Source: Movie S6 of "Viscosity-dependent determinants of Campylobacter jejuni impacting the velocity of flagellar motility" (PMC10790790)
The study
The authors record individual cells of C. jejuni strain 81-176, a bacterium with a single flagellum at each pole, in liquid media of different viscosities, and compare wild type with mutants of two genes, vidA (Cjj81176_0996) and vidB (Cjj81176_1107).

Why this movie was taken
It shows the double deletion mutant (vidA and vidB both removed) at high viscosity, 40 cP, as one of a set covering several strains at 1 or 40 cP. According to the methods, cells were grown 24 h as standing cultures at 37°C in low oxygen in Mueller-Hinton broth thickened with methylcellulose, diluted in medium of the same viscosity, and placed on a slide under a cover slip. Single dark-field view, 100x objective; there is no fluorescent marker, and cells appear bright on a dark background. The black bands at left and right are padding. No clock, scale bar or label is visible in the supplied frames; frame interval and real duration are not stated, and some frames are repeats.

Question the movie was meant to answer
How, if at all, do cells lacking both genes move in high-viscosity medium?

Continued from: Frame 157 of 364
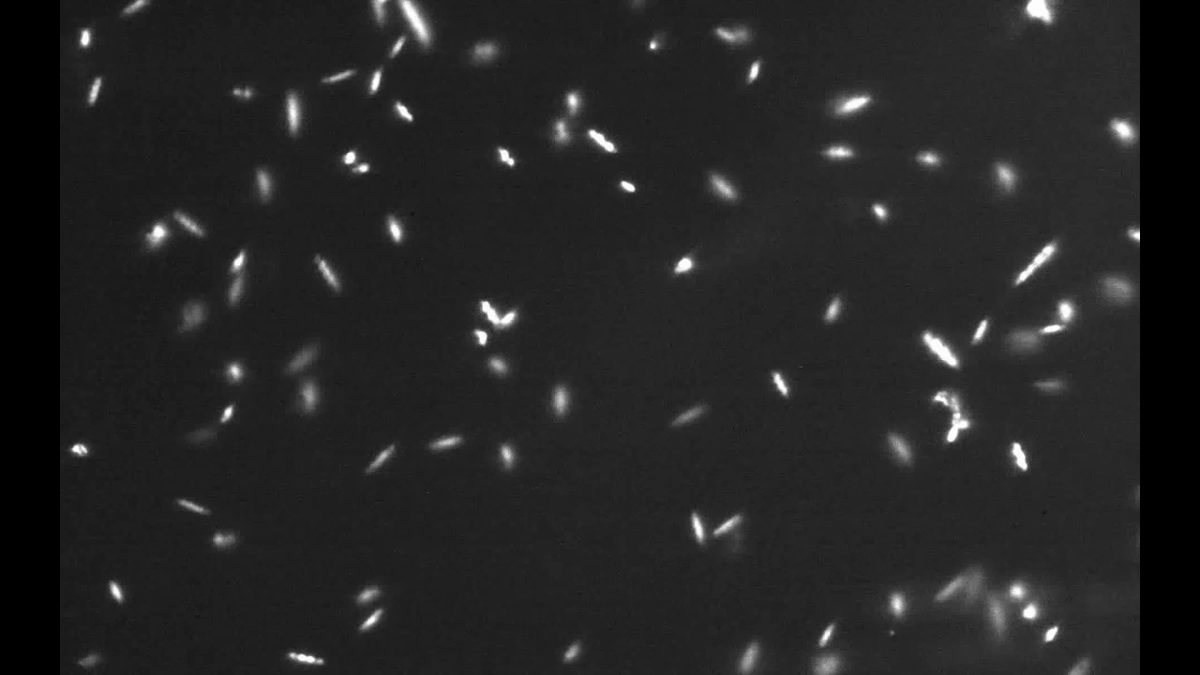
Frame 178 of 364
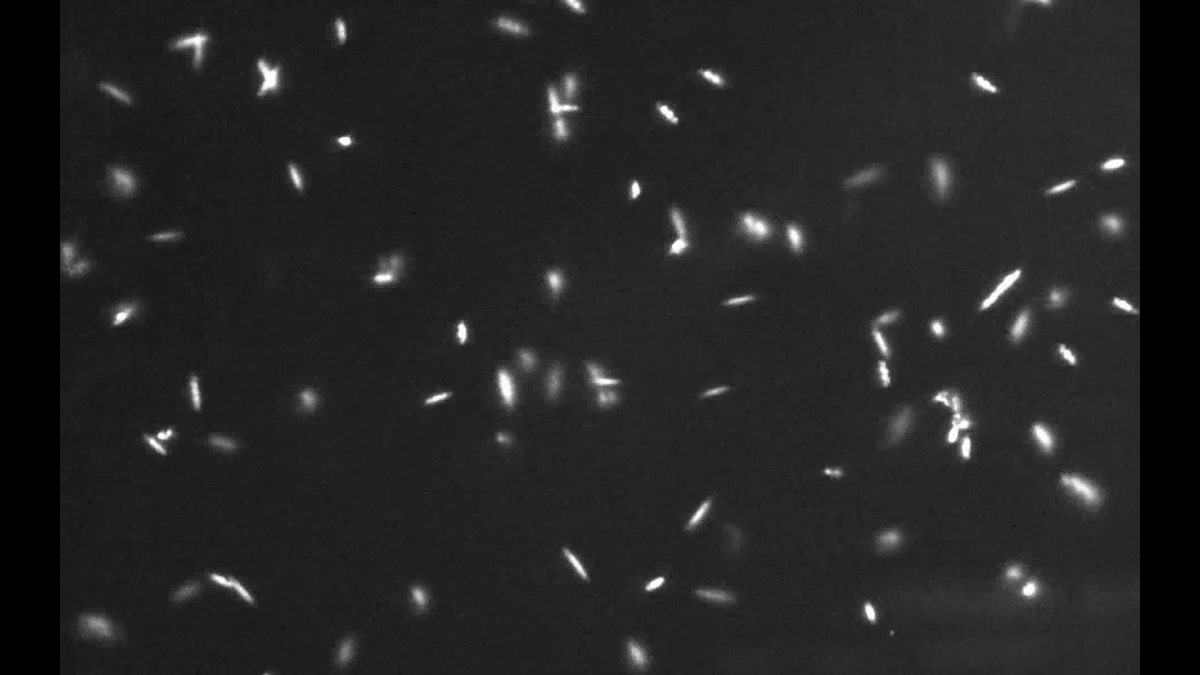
The double mutant can reverse as well as run, so losing vidA and vidB has probably not removed its motors' ability to switch rotation. The long rod above and to the side of the stuck clump is recognisable throughout: it travels along its own axis for about one body length, returns about two-thirds of a length, then starts out again, without turning its body. A shorter rod advances beside the clump for about two lengths, pauses, and retreats along nearly the same line, slowly at first. These two cells shuttle along different axes while a compact body nearby hardly shifts, so drift cannot explain them. The two poles have probably exchanged leading and trailing roles, though flagellar wrapping is unresolved. In other work, runs and reversals alternate in this way in wild-type *C. jejuni* and are called darting motility (PMC7332011).

The thick rod, now clearly running back the way it first came, passes the clump and covers nearly four lengths on one heading, then slows to a creep as it blurs and tilts. Its thrust may have fallen, or steeper swimming may hide some of its motion.

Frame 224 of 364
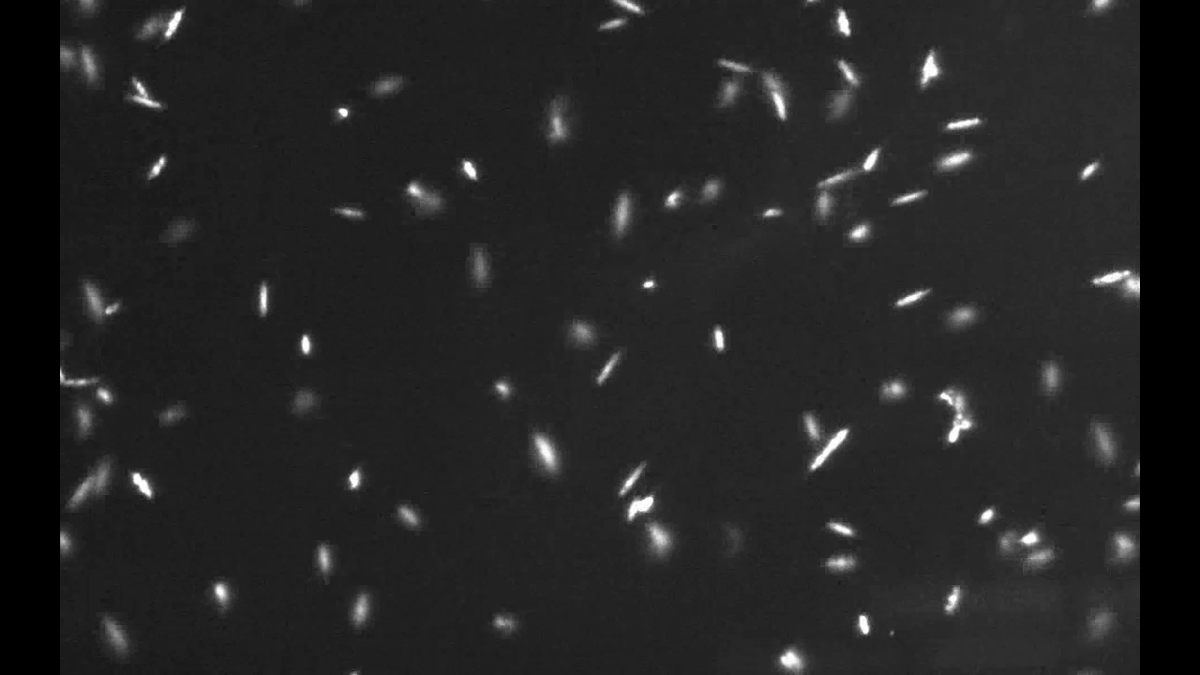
The double mutant can reverse more than once within a run and still make net progress. The long, beaded rod that was shuttling above the stuck clump now swims past it for about two and a half body lengths at its own axis's heading, backs up by roughly two-thirds of a length, then resumes its first heading for about two lengths, fastest at the end. Its body keeps nearly the same tilt throughout, so both motors have probably switched rotation twice, swapping the leading and trailing poles without turning the cell. The rod covers about four lengths overall because its forward runs outlast its retreat.

A thick rod left of centre probably shuttles too, but stays within about two lengths of its start, so similar switching can give little net travel.

Near the clump, a short rod lying against its lower end soon leaves while the clump stays fixed, so contact alone does not bind swimmers. Without wild type alongside, the reversal rate cannot be judged normal or altered.

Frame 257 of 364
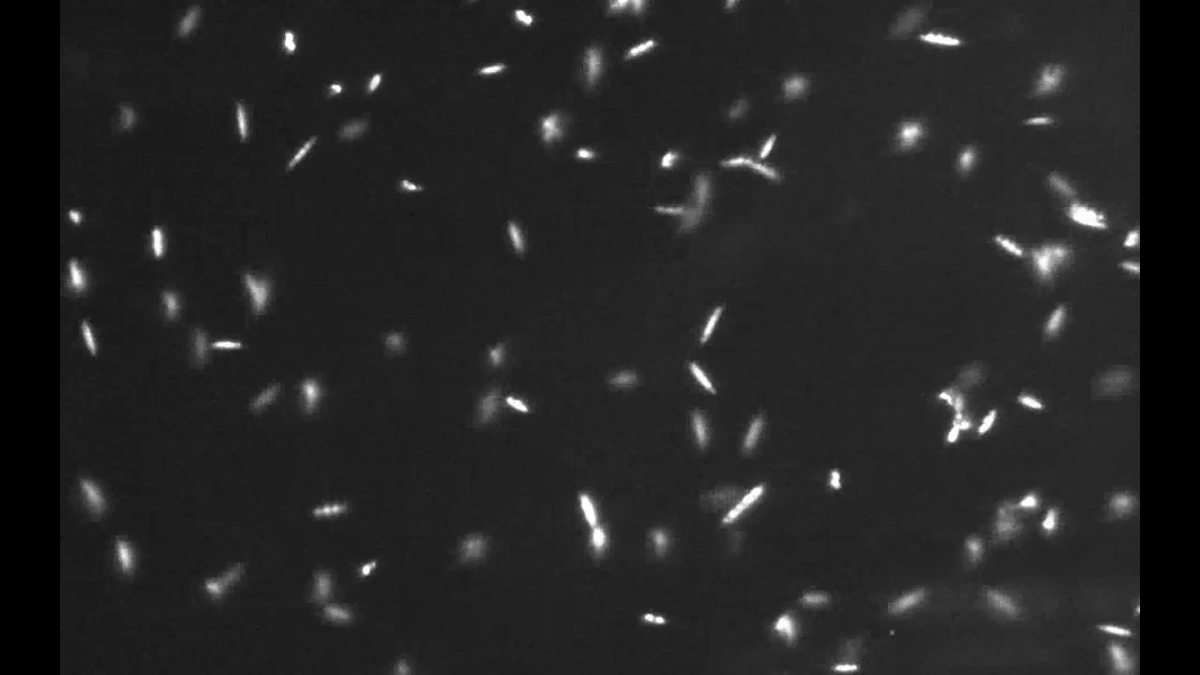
The double mutant's motors probably switch independently in each cell, and the time between switches sets how far a cell gets. A long, beaded rod beside the stuck clump, probably the earlier shuttling one, swims steadily away for about two body lengths, backs up about one length, then resumes its first heading. Its tilt stays nearly constant, as expected if the two poles exchange leading and trailing roles without turning the cell.

The thick rod left of centre keeps a different schedule. It backs up about half a length, runs about four lengths the other way, nearly stops as the long rod retreats, then backs up about two lengths along the same path. The cell whose switching gave little net travel in the last interval is now carried well away by one long run, so net travel depends on run length as much as on whether a cell switches.

These unmatched timings argue against shared flow or a common stimulus. Known chemotaxis signalling, through CheY acting on the motor, could supply such cell-by-cell switching, but that is not visible here.

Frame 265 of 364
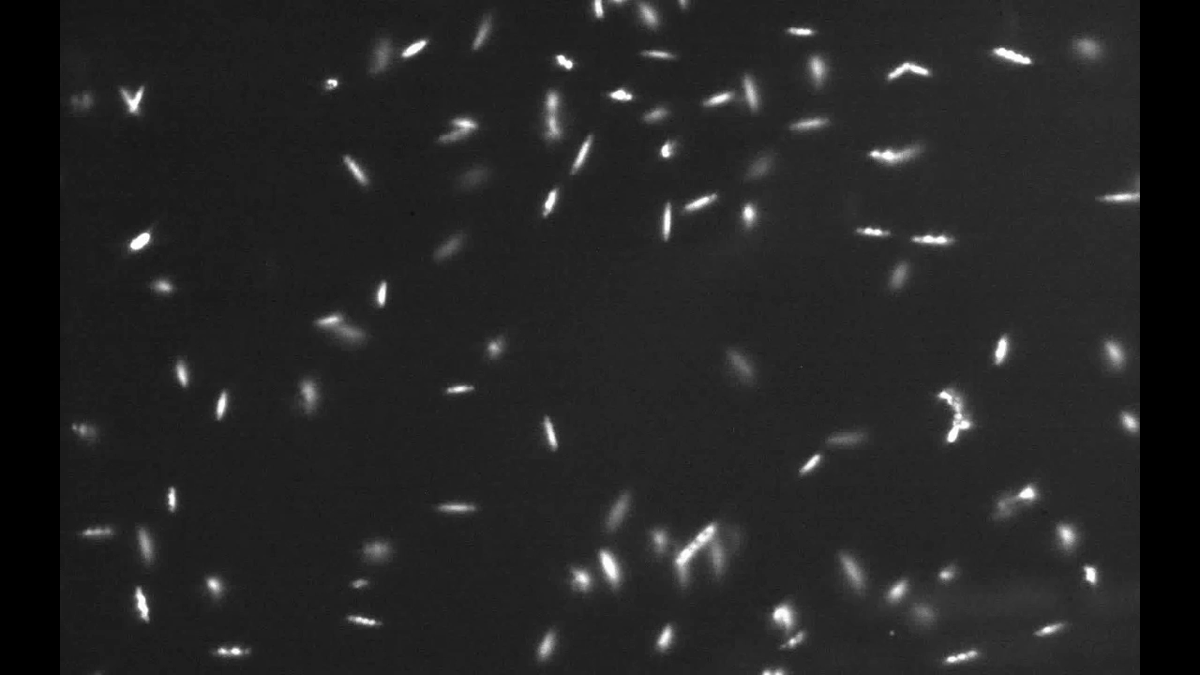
The double mutant's swimmers can go from rest to steady propulsion, without turning around. A short rod beside the stuck clump holds its place, then leaves along its own axis for about two body lengths. Its motors may have restarted, or its two flagella may have stopped opposing each other; release from brief contact with the clump or the glass could look similar.

The bright, thick rod in the lower middle of the field, the shuttling cell of the last interval, ends its retreat, stands almost still for a few frames, then advances about one and a half lengths back the other way with little change in tilt. This is another reversal in a cell that had already switched twice, so each run of this rod ends in switching rather than in a turn of the body.

Above the clump, a beaded rod and a shorter rod swim into focus and toward each other on nearly the same line, so each powers its own motion.

The displacements of all swimmers rise and fall together because every third frame repeats the one before; this is timing, not a shared response of the cells.

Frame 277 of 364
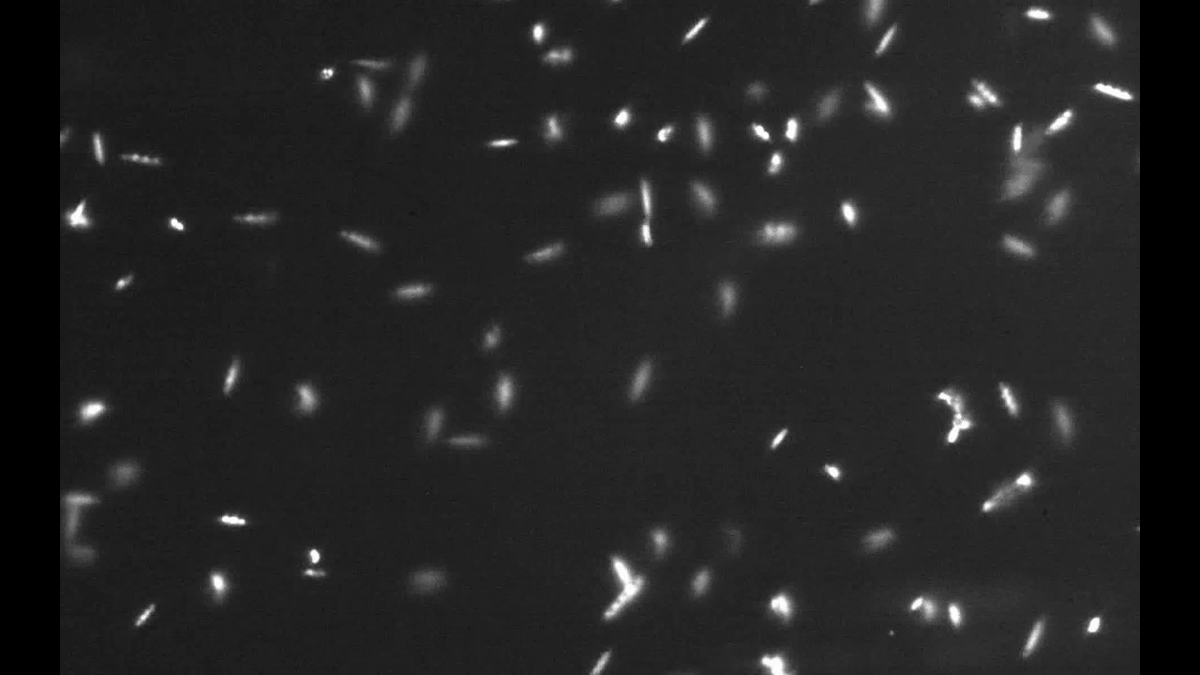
The double mutant's cells again combine sustained runs with back-and-forth motion, so probably both thrust and motor switching persist without vidA and vidB. Of the two rods that were approaching each other above the stuck clump, the beaded one meets and overlaps the shorter one, then keeps its heading for about four body lengths in all before blurring out of focus. The encounter neither turns nor captures it, while the shorter rod can no longer be followed with confidence.

The bright, thick rod in the lower middle of the field probably reverses twice: it advances about half a length, backs up slightly more than one, then advances again at nearly the same tilt. Both poles probably exchanged leading and trailing roles each time, leaving it close to where it began. A long, beaded rod meanwhile travels about one and a half lengths along its own axis and ends against it as a V; whether they touch or merely overlap is unclear.

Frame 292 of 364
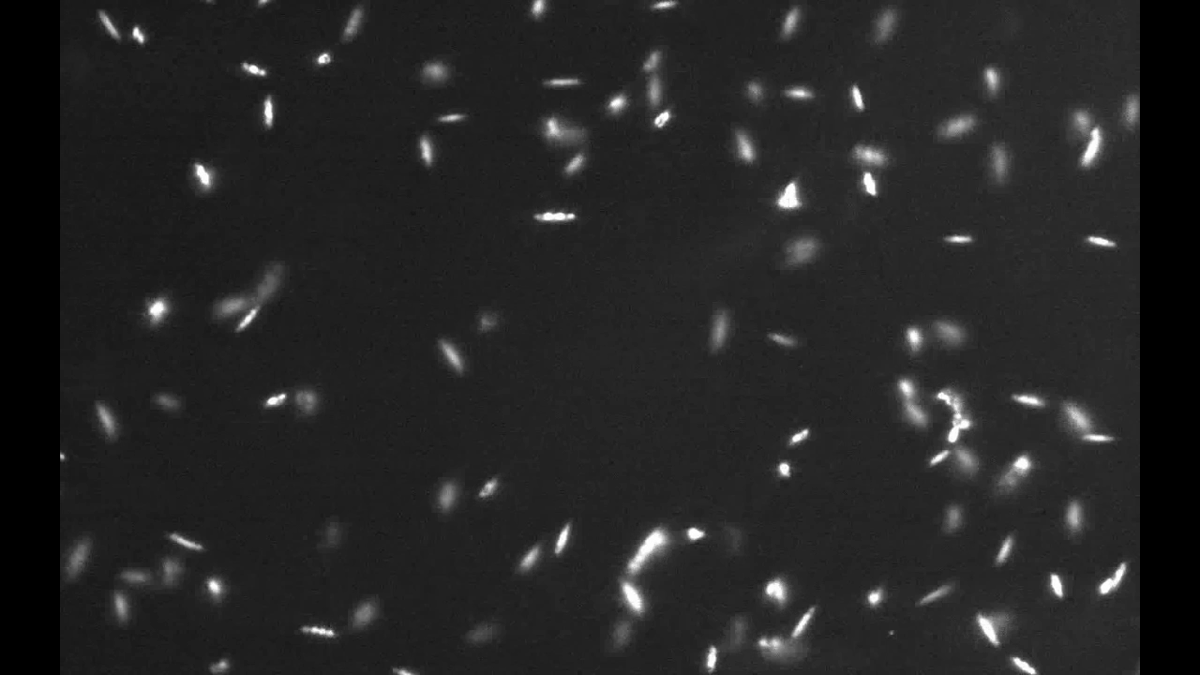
The double mutant's cells still drive themselves in opposing directions. A beaded rod beside the stuck clump swims away for about three body lengths, while a blurred rod follows a parallel path at another depth. Meanwhile a short bright rod swims more than four of its own lengths toward the clump without an evident reversal, slipping past another cell on the way, so neither blocks the other.

That other cell is a small one that begins as a compact spot. It flattens into a rod, swims about two lengths toward the clump, then reverses and goes back about three lengths before shrinking to a spot again. Some compact bodies are therefore motile rods tilted toward end-on, and short cells reverse as long ones do.

The V in the lower middle comes apart by sliding. The long beaded rod backs up briefly, then travels just over one length the other way. The thick rod probably advances nearly two lengths and returns more than one. They were therefore not rigidly joined, and both probably switched motor rotation, though one pushing the other at contact could add to this. They end nearly end to end, so weak adhesion remains possible.

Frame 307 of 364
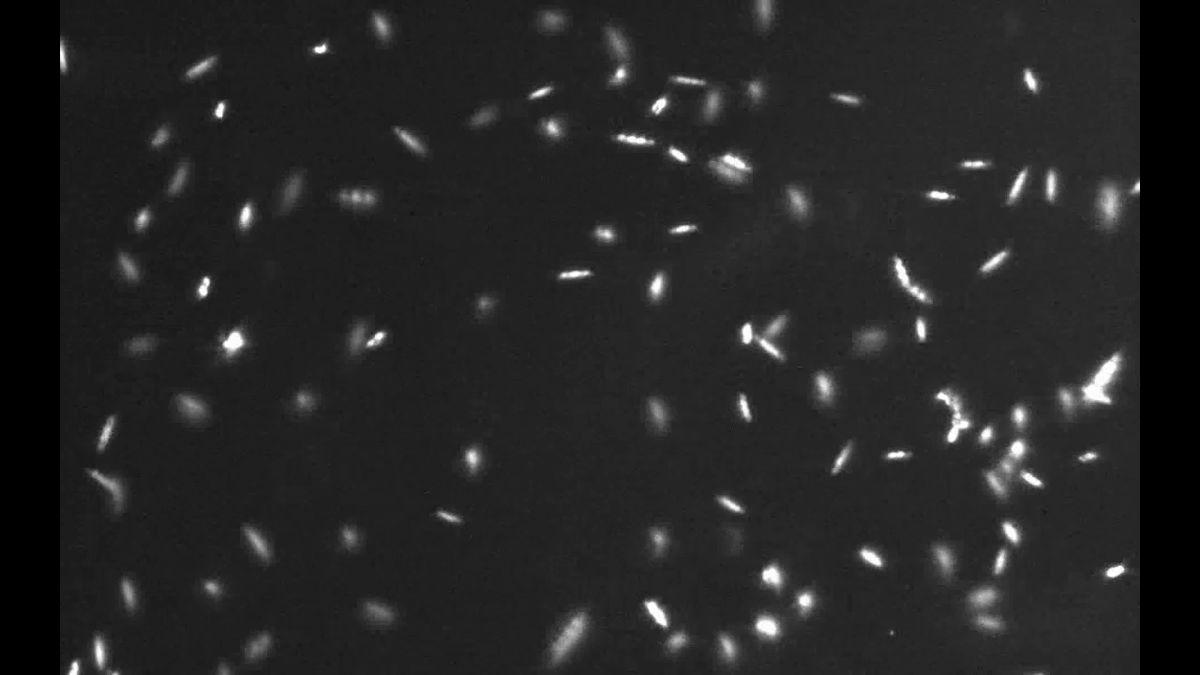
Single runs in the double mutant can last far longer than the short shuttling of the last few intervals, so its motors do not always switch often. A short, slim rod above the stuck clump swims straight across the middle of the field for about nine of its own lengths. It blurs midway and sharpens again on the same line, so it kept its heading while changing depth. A beaded rod in the upper field runs on a similar heading for nearly five lengths before blurring. Neither visibly reverses, and each probably kept its two flagella working together throughout. Drift does not carry them: the clump stays fixed, and a compact body near the beaded rod's path moves almost at right angles to it.

The end-to-end pair in the lower middle separates early. Its larger, beaded member then moves off along its axis for nearly two lengths, so any adhesion I allowed for was at most brief.

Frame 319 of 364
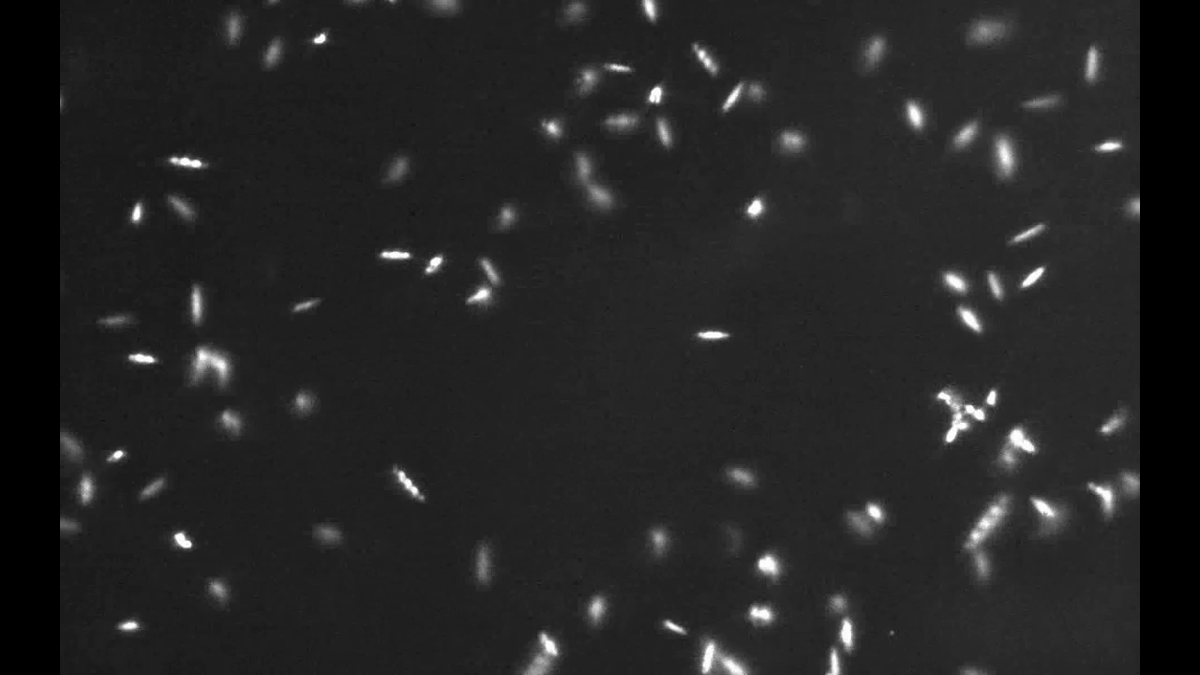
The double mutant again sustains directed thrust, and swimmers on opposing courses do not block one another. The slim rod from the previous interval probably carries on, covering another five body lengths through the middle of the field on nearly the same heading. Farther along, a beaded rod covers just over four lengths, coming into focus as it goes. Neither visibly reverses, so the two flagella of each cell probably stayed cooperative.

Just above the stuck clump, two rods approach nearly head-on, almost touch, then slip past each other, each keeping its course for about three lengths. Shared flow cannot drive such opposite paths, and contact, if any, does not bind them.

A thick rod with a helical, beaded outline probably crosses a crowd of cells beside the clump, travelling about three lengths along its own axis. A compact body there barely shifts, so even a large cell generates useful thrust at 40 cP. Where it overlaps the crowd, its identity is less certain.

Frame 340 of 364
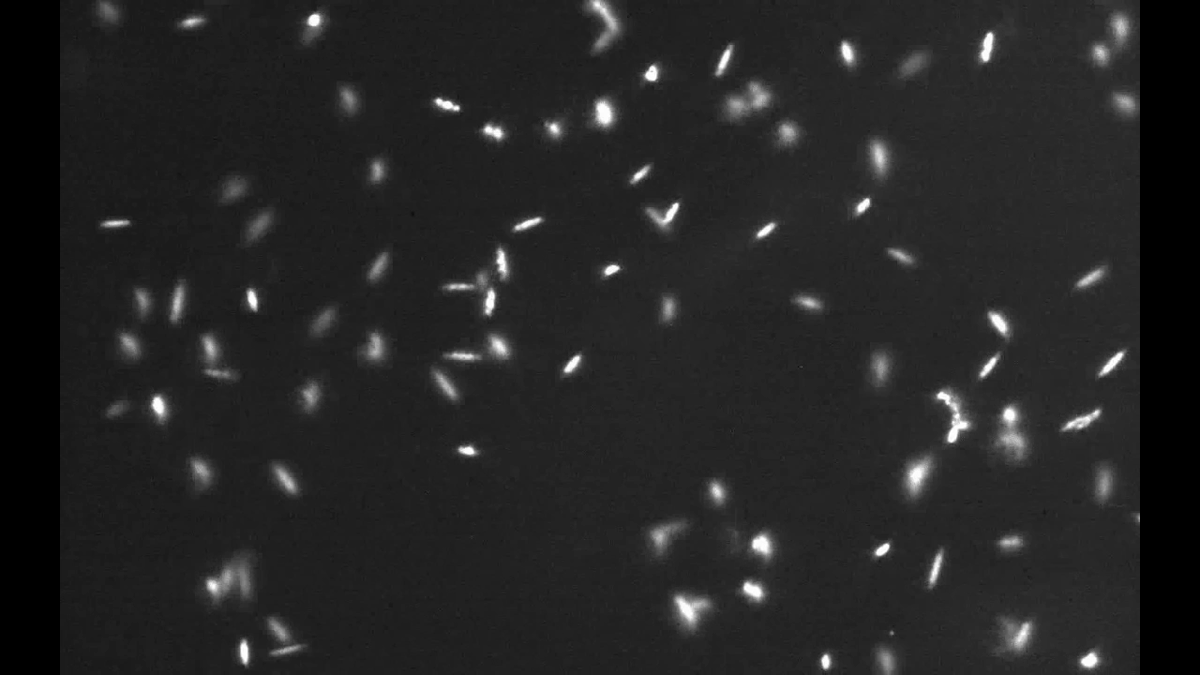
The double mutant's swimming speed does not simply fall as cell length rises, so thrust must differ enough between cells to outweigh drag. The long, thick, beaded rod below the stuck clump, nearly twice as long as most rods, swims along its own axis for about two and a half of its lengths and leaves across the lower edge. It is probably close to division or has failed to divide. A short bright rod near its path heads the other way, toward the clump, several times more slowly; it outpaces the compact bodies' drift, so it is probably weakly propelled, although tilt could hide some motion.

In the middle of the field, two similar rods swim in tandem, and the rear one moves nearly twice as fast until they overlap. Shared heading, size and focus leave motor output or flagellar coordination as likely causes. None of these cells visibly reverses, and the spread still cannot be assigned to losing vidA and vidB.

